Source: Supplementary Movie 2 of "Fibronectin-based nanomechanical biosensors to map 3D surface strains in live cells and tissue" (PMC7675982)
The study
The authors make an ultra-thin, fluorescently labelled fibronectin mesh (the NMBS), lay it on the surface of materials, cells and tissues, and follow how it deforms to measure surface strain.

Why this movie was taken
It applies the mesh at the multicellular scale. A confluent monolayer of C2C12 mouse myoblasts, labelled with CellTracker Green (shown in grey), carries an Alexa-555 fibronectin mesh (magenta in the paper's figure; lines 10 µm wide, 100 µm spacing) on its upper surface. Medium was changed to differentiation medium (2% horse serum). Confocal stacks were taken every 30 min for 24 h. The on-screen label changes from "C2C12 Monolayer" to "Segment Strain and Area Dilation", so the same time course is probably replayed with different overlays; the views in between are not certain. In the overlay, mesh segments are coloured by strain relative to their reference length (red tension, blue compression, scale -0.60 to 0.60) and mesh squares by area change (red expansion, blue contraction). Clock in hours; scale bar 100 µm.

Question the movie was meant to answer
Does the surface of the monolayer deform after the change of medium, and if so where, when, and how does this relate to the cells beneath?

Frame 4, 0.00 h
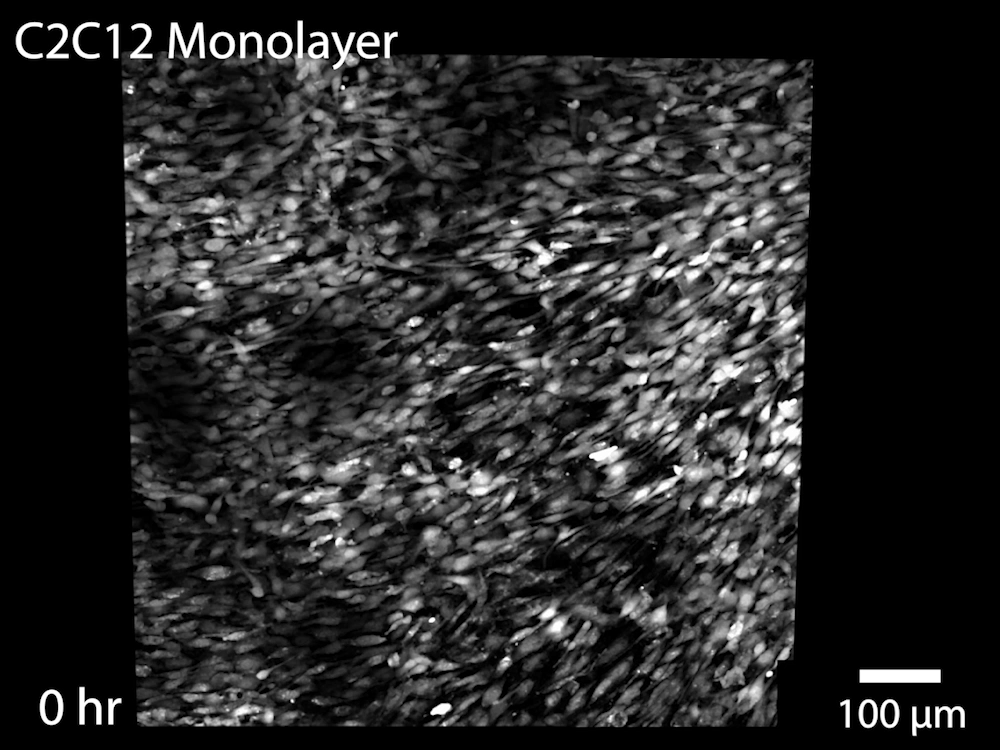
These C2C12 myoblasts are a crowded, still mostly mononucleate population of muscle precursors, starting out as a contractile sheet. Each cell pulls through actomyosin on its substrate, on matrix and, through cadherin junctions, on its neighbours; in other work, crowded spindle cells align like a nematic, so their pulling acquires a local direction. That order is already present: spindle-shaped cells lie side by side, running obliquely along the right flank and closer to horizontal at lower left, while the upper left holds rounder, less ordered cells. CellTracker fills the cytoplasm, so its uneven brightness probably reflects dye load and cell thickness or height, not contractility. Dark patches could be thin or lower-lying cells as well as true gaps.

Low-serum medium normally pushes myoblasts out of the cell cycle and, over days, toward fusion into myotubes; I see no clear myotubes here, and 24 h would capture mainly the early phase. The fibronectin mesh, not displayed in this view, rests on the upper surface, where integrins can probably bind it, so its segments should lengthen or shorten as the cells beneath move and pull. The test is whether imbalances of traction and flow stretch some regions while compressing others. A single time point shows the cell order but no strain yet.

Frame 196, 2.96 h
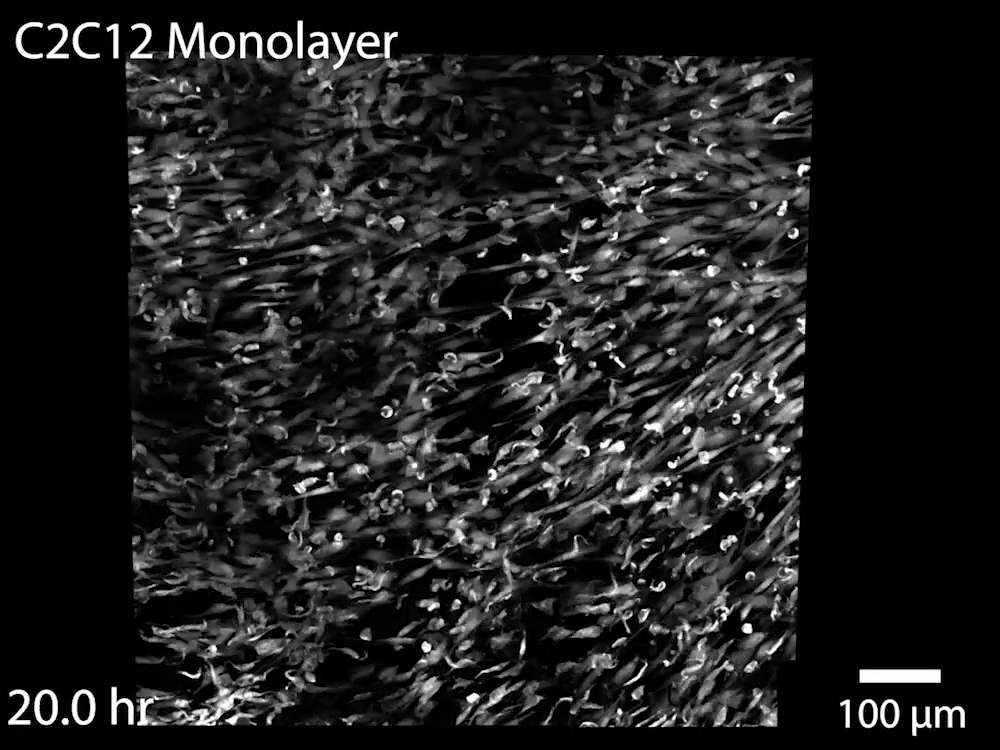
By the movie's own clock this interval covers 20 h, during which the crowded sheet loosens into slimmer, more separated spindles while keeping its main axis of alignment. The dark share of the field grows from about a quarter to two fifths. The oblique order on the right flank persists, so the axis along which these cells probably pull is stable even as their packing changes. Small, bright, rounded or hooked cells are scattered widely by 7.5 h and become more numerous. They are probably cells losing adhesion or dying: in other work, a fraction of C2C12 cells undergo apoptosis early in differentiation medium [PMC7206035], while the survivors leave the cell cycle. Retracted live cells curling on top of the sheet would look similar, and no death marker is shown.

The first dark space opens in the upper centre by about 2.5 h; just below it a larger one grows from about 7 h and is wide by 20 h, elongated along neighbouring spindles. Cell loss plus contraction of aligned neighbours could open them, although thin, weakly dyed cells may still span them. I see no clear myotubes, so fusion need not explain this remodelling. Surface strain remains unmeasured without the mesh.

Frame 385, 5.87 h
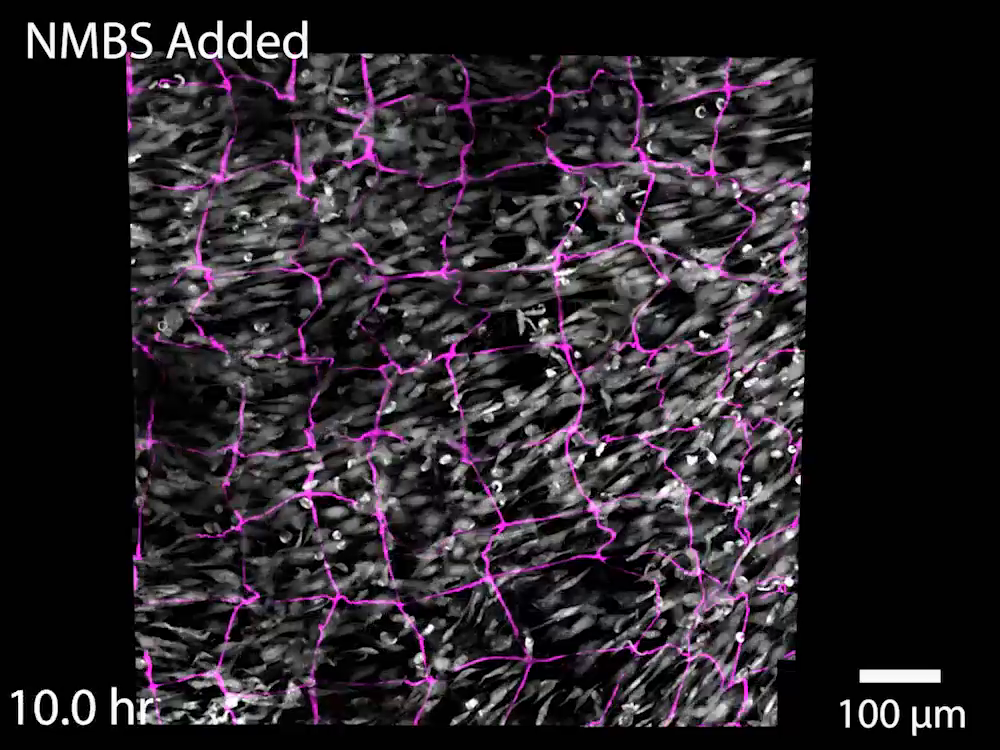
The same culture is now replayed from 0 h with its fibronectin mesh shown; the apparent refilling of the sheet is a rewind, not recovery. The myoblasts deform this surface layer unevenly. At 1.5 h the mesh is still close to a regular grid, with a few kinks, so its reference shape may already include some handling or cell pulling. By 5.5 h many segments bend and intersections shift, and at 10 h the distortion persists.

Near the centre, beside opening dark spaces, one line running across the cell axis changes from a zigzag to a smooth bow, suggesting it is pulled taut. Toward the right flank, neighbouring segments become wavy, as slack or compressed fibronectin would. Integrin-bound cells that draw together in one place while separating in another probably cause this contrast. Kinks about a cell wide suggest that individual cells also tug locally. Faint breaks could be thinned, torn or covered fibronectin, so strain still needs the segment measurements.

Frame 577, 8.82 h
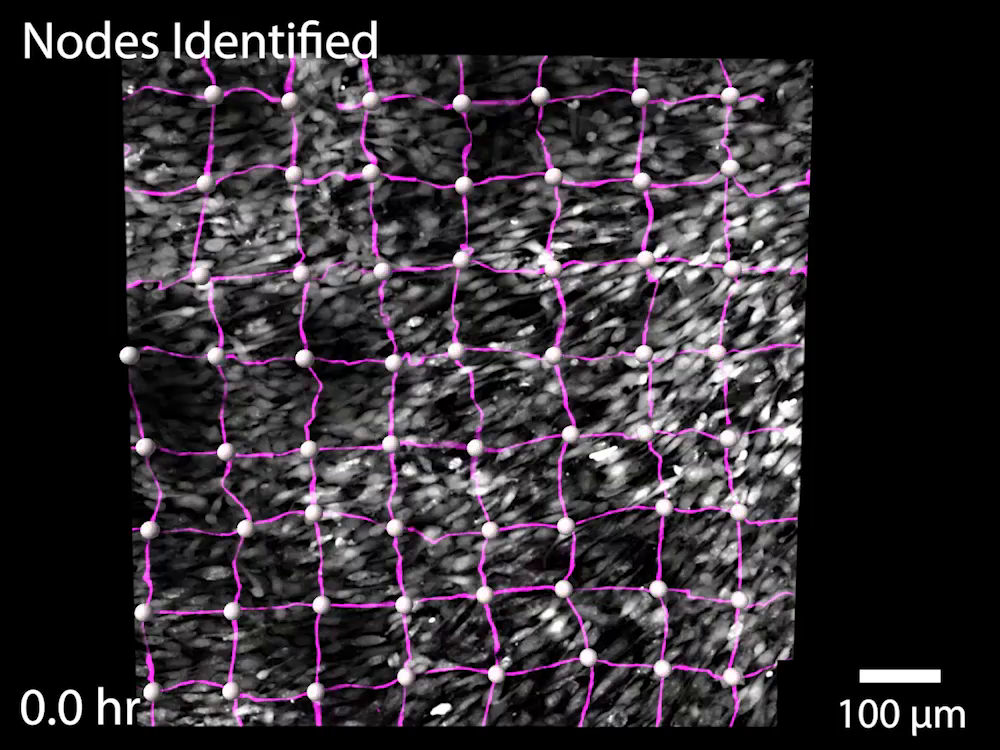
The myoblast layer keeps pulling apart through 22.5 h, while its surface fibronectin gathers in some places and thins in others. Beside the central opening, the bowed segment is nearly straight by 14.5 h, consistent with local tension. At the other end of the openings, two segments crossing the cell axis are reduced to faint or broken threads. One of them joins crossings that have drawn closer together, so a net stretch cannot explain its break; single cells probably tugged it apart locally, or it dropped where its supporting cells parted. Toward the right flank, fibronectin stays kinked and looped, as if cells are gathering slack. The overall amount of distortion hardly grows after 10 h, but crossings keep shifting, so the layer is still rearranging: curled bright cells accumulate and the gaps widen. Cell loss may therefore contribute as much as contraction, and no clear myotubes appear.

The return to a regular grid is a rewind, not elastic recovery. Crossings marked at 0 h provide the reference: spacing of roughly 100 µm pools the pull of many cells, and reports surface strain only where fibronectin stays intact and attached.

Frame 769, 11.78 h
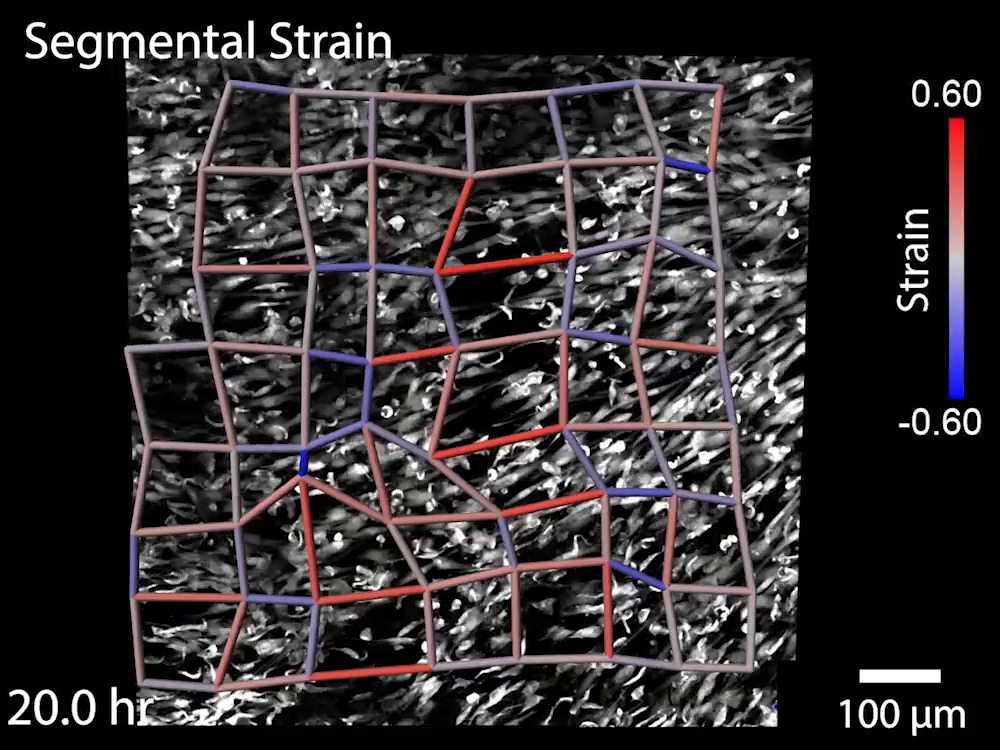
The myoblasts now build a patchy strain map, with stretched regions bordering shortened ones instead of the whole sheet contracting evenly. By 2.5 h a few segments near the upper centre have already lengthened or shortened, but other strong changes accumulate through 20 h. The longest extensions, roughly 40–45%, border the sparse central zone and run close to the local cell axis; shortened segments lie on both sides, where cells probably gather. Aligned myoblasts shortening on the flanks could draw weakly connected central cells apart, although cell loss or migration could do the same.

The central stretch persists, whereas an early shortened segment near it partly recovers and some edge segments lose their extension, so cell forces and attachments are still rearranging. These straight segments join crossings, so they measure surface displacement and ignore fibronectin kinks; positive strain does not prove higher stress. My earlier emphasis on tension across the cell axis was too narrow: the largest central stretch is mostly along it.

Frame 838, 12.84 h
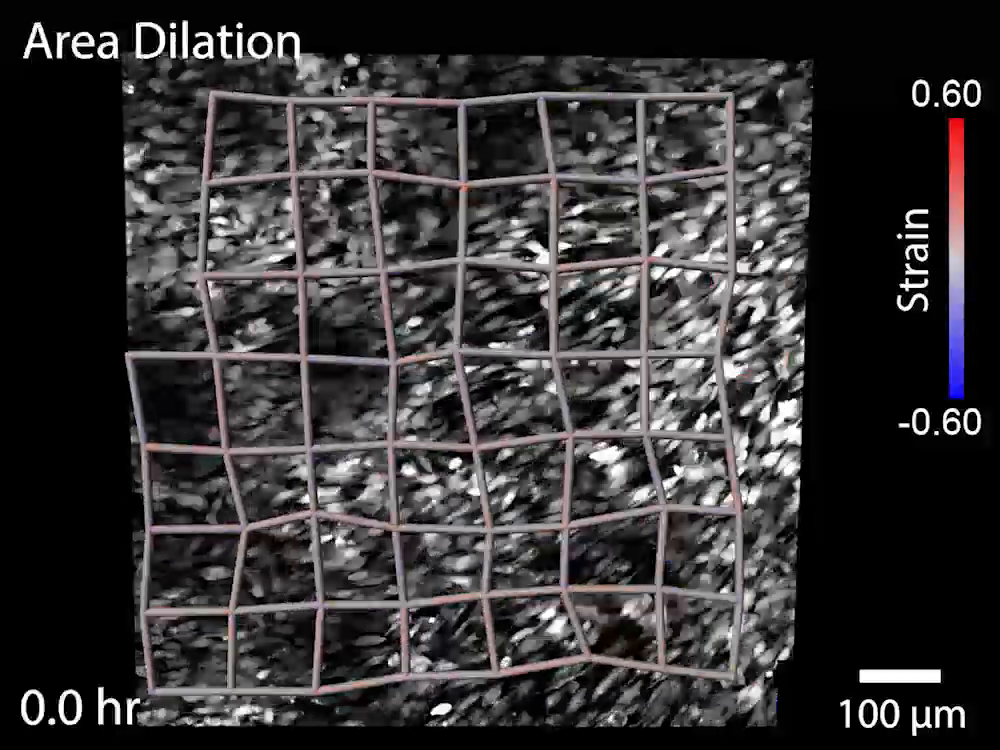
The monolayer has settled into a largely fixed pattern of stretch and shortening: from 20 to 23 h the long segments around the central opening change little, although one right-flank segment shortens further and, at the opening's corner, compression moves from one segment into the next. Most rearrangement therefore came earlier, while curled, bright cells continue to gather around the gaps.

The reversed playback reveals an order within that pattern. The segment running across the upper edge of the opening is stretched by about a quarter at 2.5 h, shortened by about as much at 5.5 h, and only later becomes the longest, whereas its steeper neighbour stays stretched throughout after about 2 h. Cells there probably pulled apart, drew together again, then separated as their connections failed or cells were lost, so this stretch was not a steady pull from the start.

At 0 h the nearly neutral segments and uncoloured squares supply the area reference. Some centrally stretched squares also have shortened sides, so area dilation should separate real spreading of the surface from shear or elongation at nearly constant area.

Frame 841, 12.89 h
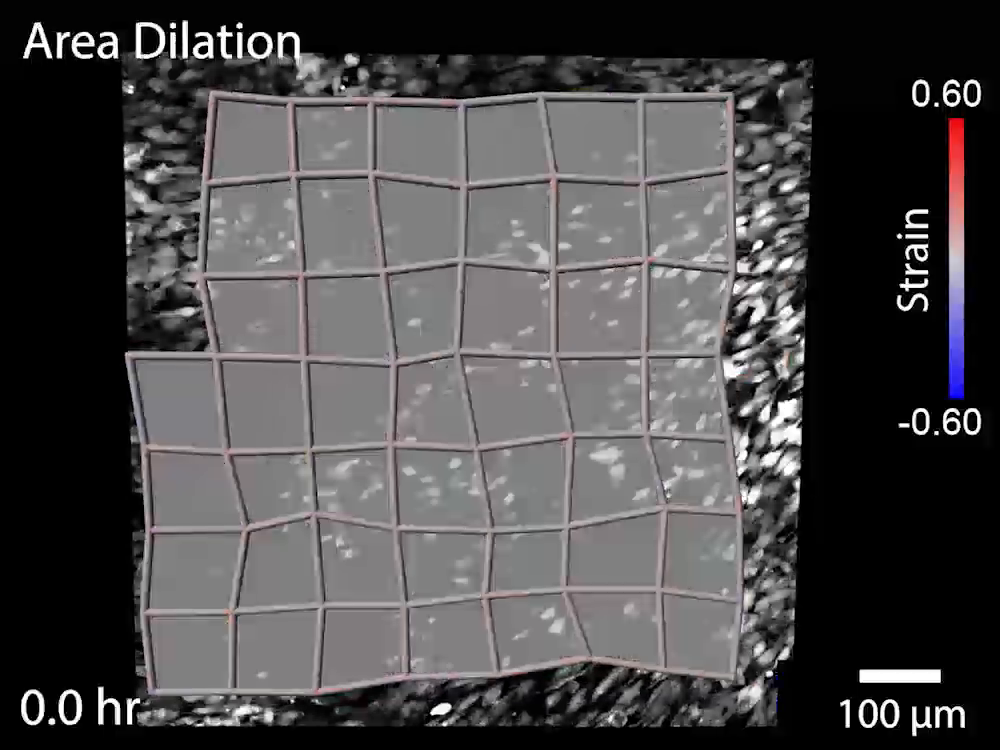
The myoblast sheet has not changed: the culture is still at 0 h, and the apparent loss of cells is only the area map covering all but the brightest ones. What is new is the zero point. Every mapped patch of surface reads as neutral, including skewed and unequal ones, so each is evidently compared with its own starting area rather than with an ideal 100 µm square. Any distortion from handling, or from cells pulling before imaging began, is therefore set to zero, and later changes will report only what the cells add.

Each patch covers many myoblasts, so its area will reflect their combined spreading, crowding or loss, not one cell's contraction. If aligned cells simply slide past one another, a patch could elongate with little area change. If cells separate around the central opening while others gather on its flanks, expanding patches should border contracting ones.

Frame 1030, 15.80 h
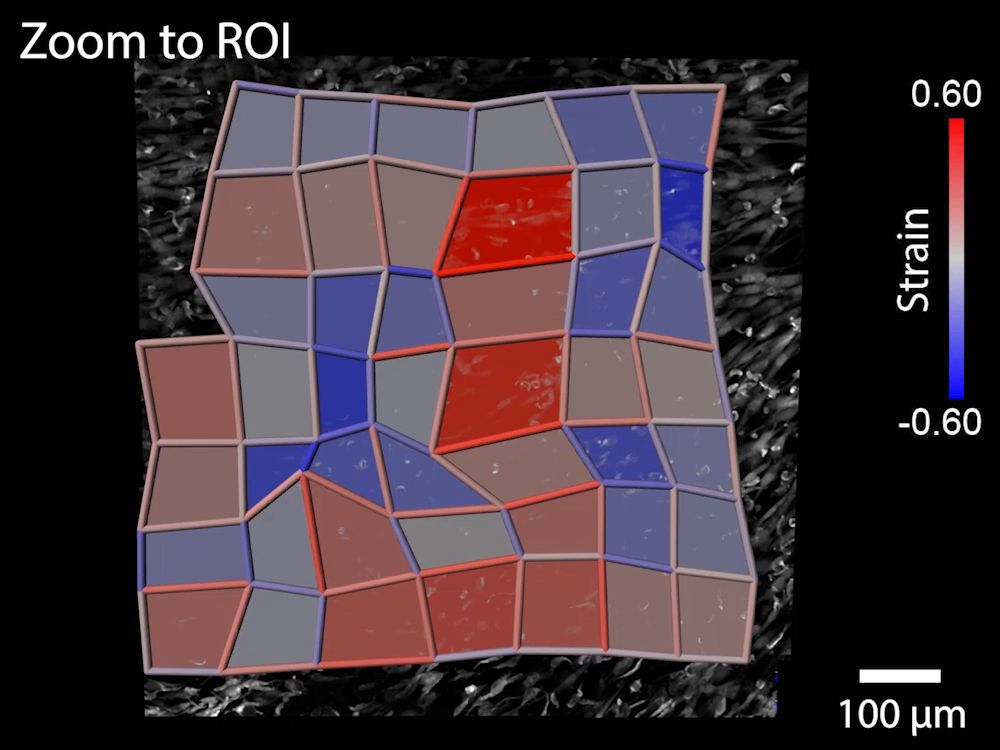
The myoblast sheet redistributes its surface rather than shrinking as a whole: the total mapped area at 23 h is within about 1% of its start, while neighbouring patches trade area. By 4.5 h, a column left of centre is already contracted and largely stays so. Two central patches become the most expanded, by different routes. The upper one gains about a third of its area by 2.5–4 h, loses it again by about 6 h, then regains it by 8.5 h and grows further; the lower one only starts to expand at about 6 h and climbs to the end. By then both are longer mainly along the nearby cell axis as the contracted column is narrower along the same direction, consistent with cells shifting or pulling sideways out of the centre. Cell loss may add to this, since curled cells also collect there.

Other regions reverse. Right-flank patches expanded at 4.5 h drift back to neutral or contracted, so my picture of that flank simply gathering slack was too simple; a lower central patch also goes from expansion to contraction. The spread of area change is nearly complete by 5 h, yet the layout then bears little relation to the final one, so attachments are probably being remodelled throughout. One flattened lower patch ends near neutral: local shear at nearly constant area. Where fibronectin has broken, expansion means its anchor points separated, not that the cells spread.

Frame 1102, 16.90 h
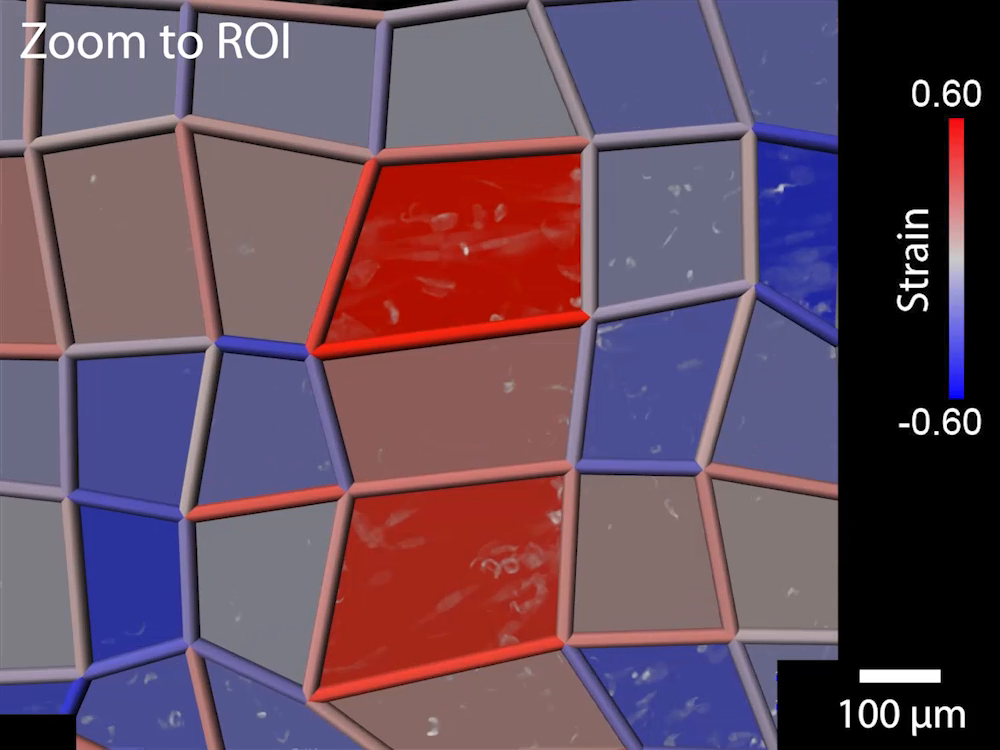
The myoblast sheet does not visibly change here: the strain and area pattern is held fixed while the view closes in on the central region, so the larger patches are magnification, not growth.

The closer view shows how neighbouring cell groups share the deformation. Along the lower edge of the upper expanded patch, a strongly stretched segment meets a strongly shortened one, so much of the gain on one side is displacement of their shared crossing away from the centre. Between the two expanded patches, the middle patch is longer along the nearby cell axis but has shortened sides, so its area rises only modestly. The surface there probably narrows as it is drawn out, whereas the patches above and below open more fully.

Curled cells lie over expanded patches but also over contracted ones, which weakens my suggestion that cell loss drives expansion. Uneven traction or migration along aligned cells remains plausible, but this static map cannot separate them.

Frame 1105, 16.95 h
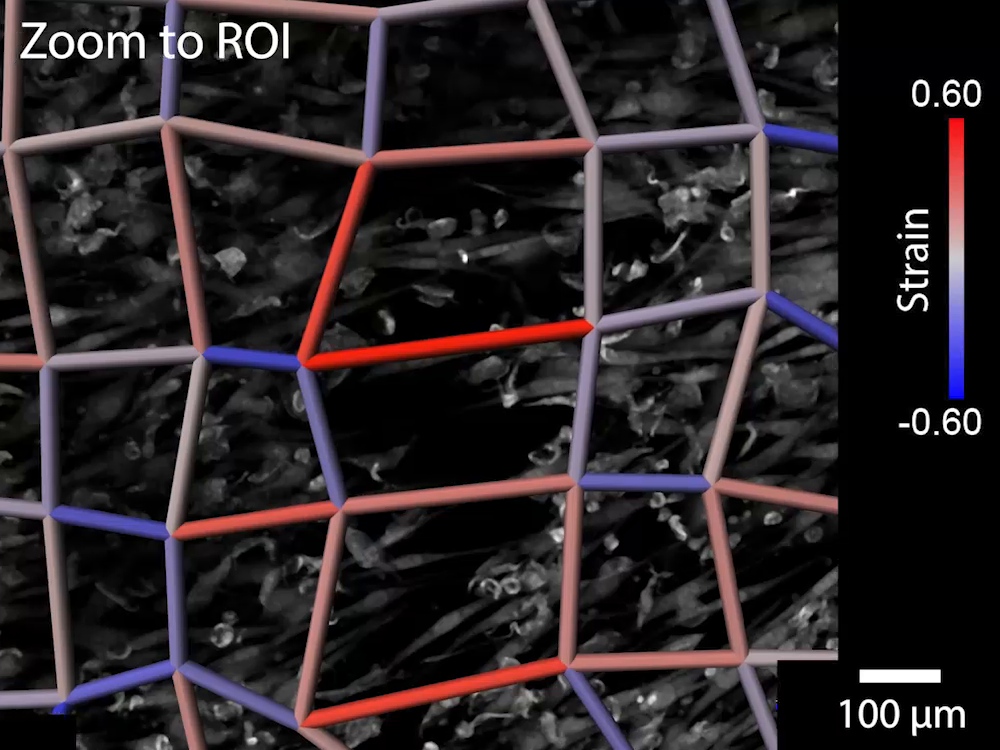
The myoblast sheet is still held at the same late state; lifting the area map changes only what can be compared, because the cells beneath the strain pattern are now visible. Across the mapped patches, those that expanded tend to have more dark space, as expected if cells parted there or were lost, but the match is only partial. Most contracted patches left of the centre are filled with crowded, overlapping spindles, as expected if cells gathered there, although the most contracted of them is itself fairly sparse. The largest dark opening lies in the middle patch, whose area rose only modestly, while the strongly expanded patches above and below still hold spindles running near their long axis. A nearly neutral patch at the top is sparse too.

Cell depletion and surface expansion are therefore related but separable. Spindles remain at both ends of the central opening, so withdrawal along their axis is plausible, and the long segments probably record their separating anchors. Thin or deeper cells could still line the dark space. Curled cells now appear across nearly every patch, further weakening local cell loss as the main cause of expansion.

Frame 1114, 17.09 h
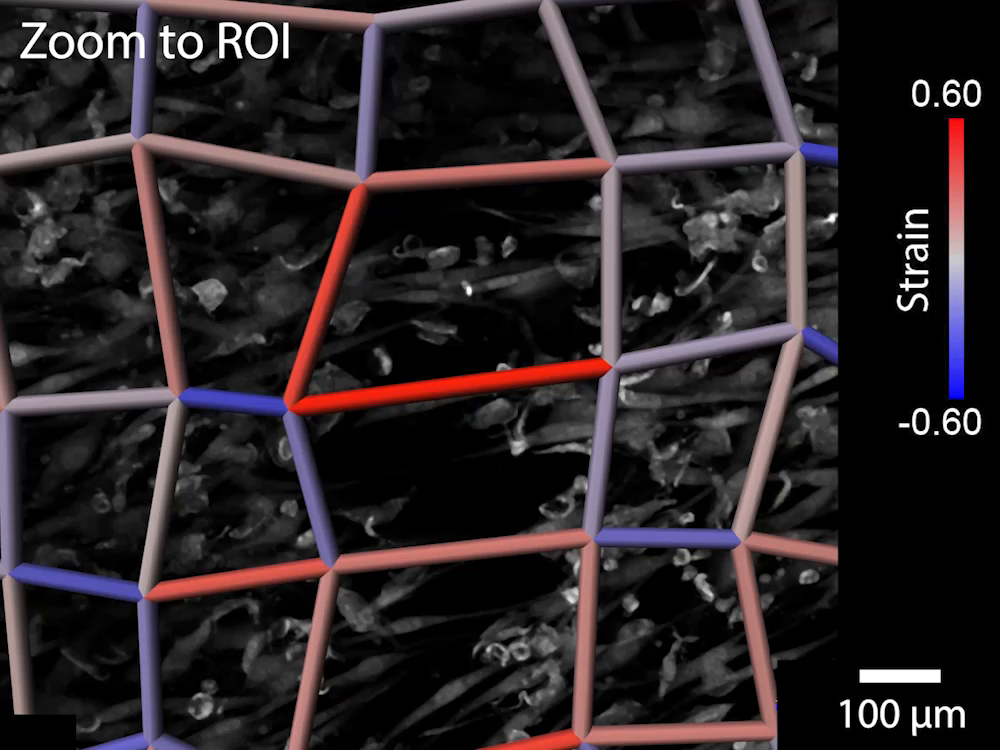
The myoblast sheet does not change here: the same late state is simply enlarged further, so cells and patches only appear to grow, and the scale bar evidently does not follow the zoom.

The closer view shows that cell orientation explains only part of the deformation. The two longest stretched segments follow the spindles beside them, near-horizontal around the opening and more oblique in the patch below. In the row beneath the opening, stretched segments also run into a shortened one at the opening's far end, where overlapping cells border the gap, consistent with cells drawing back along their axis. Yet the steep, strongly stretched segment beside the upper patch crosses the spindles. Axial pulling alone would not readily lengthen it; neighbouring cell files probably also separated or sheared past one another. A static view cannot tell which came first.

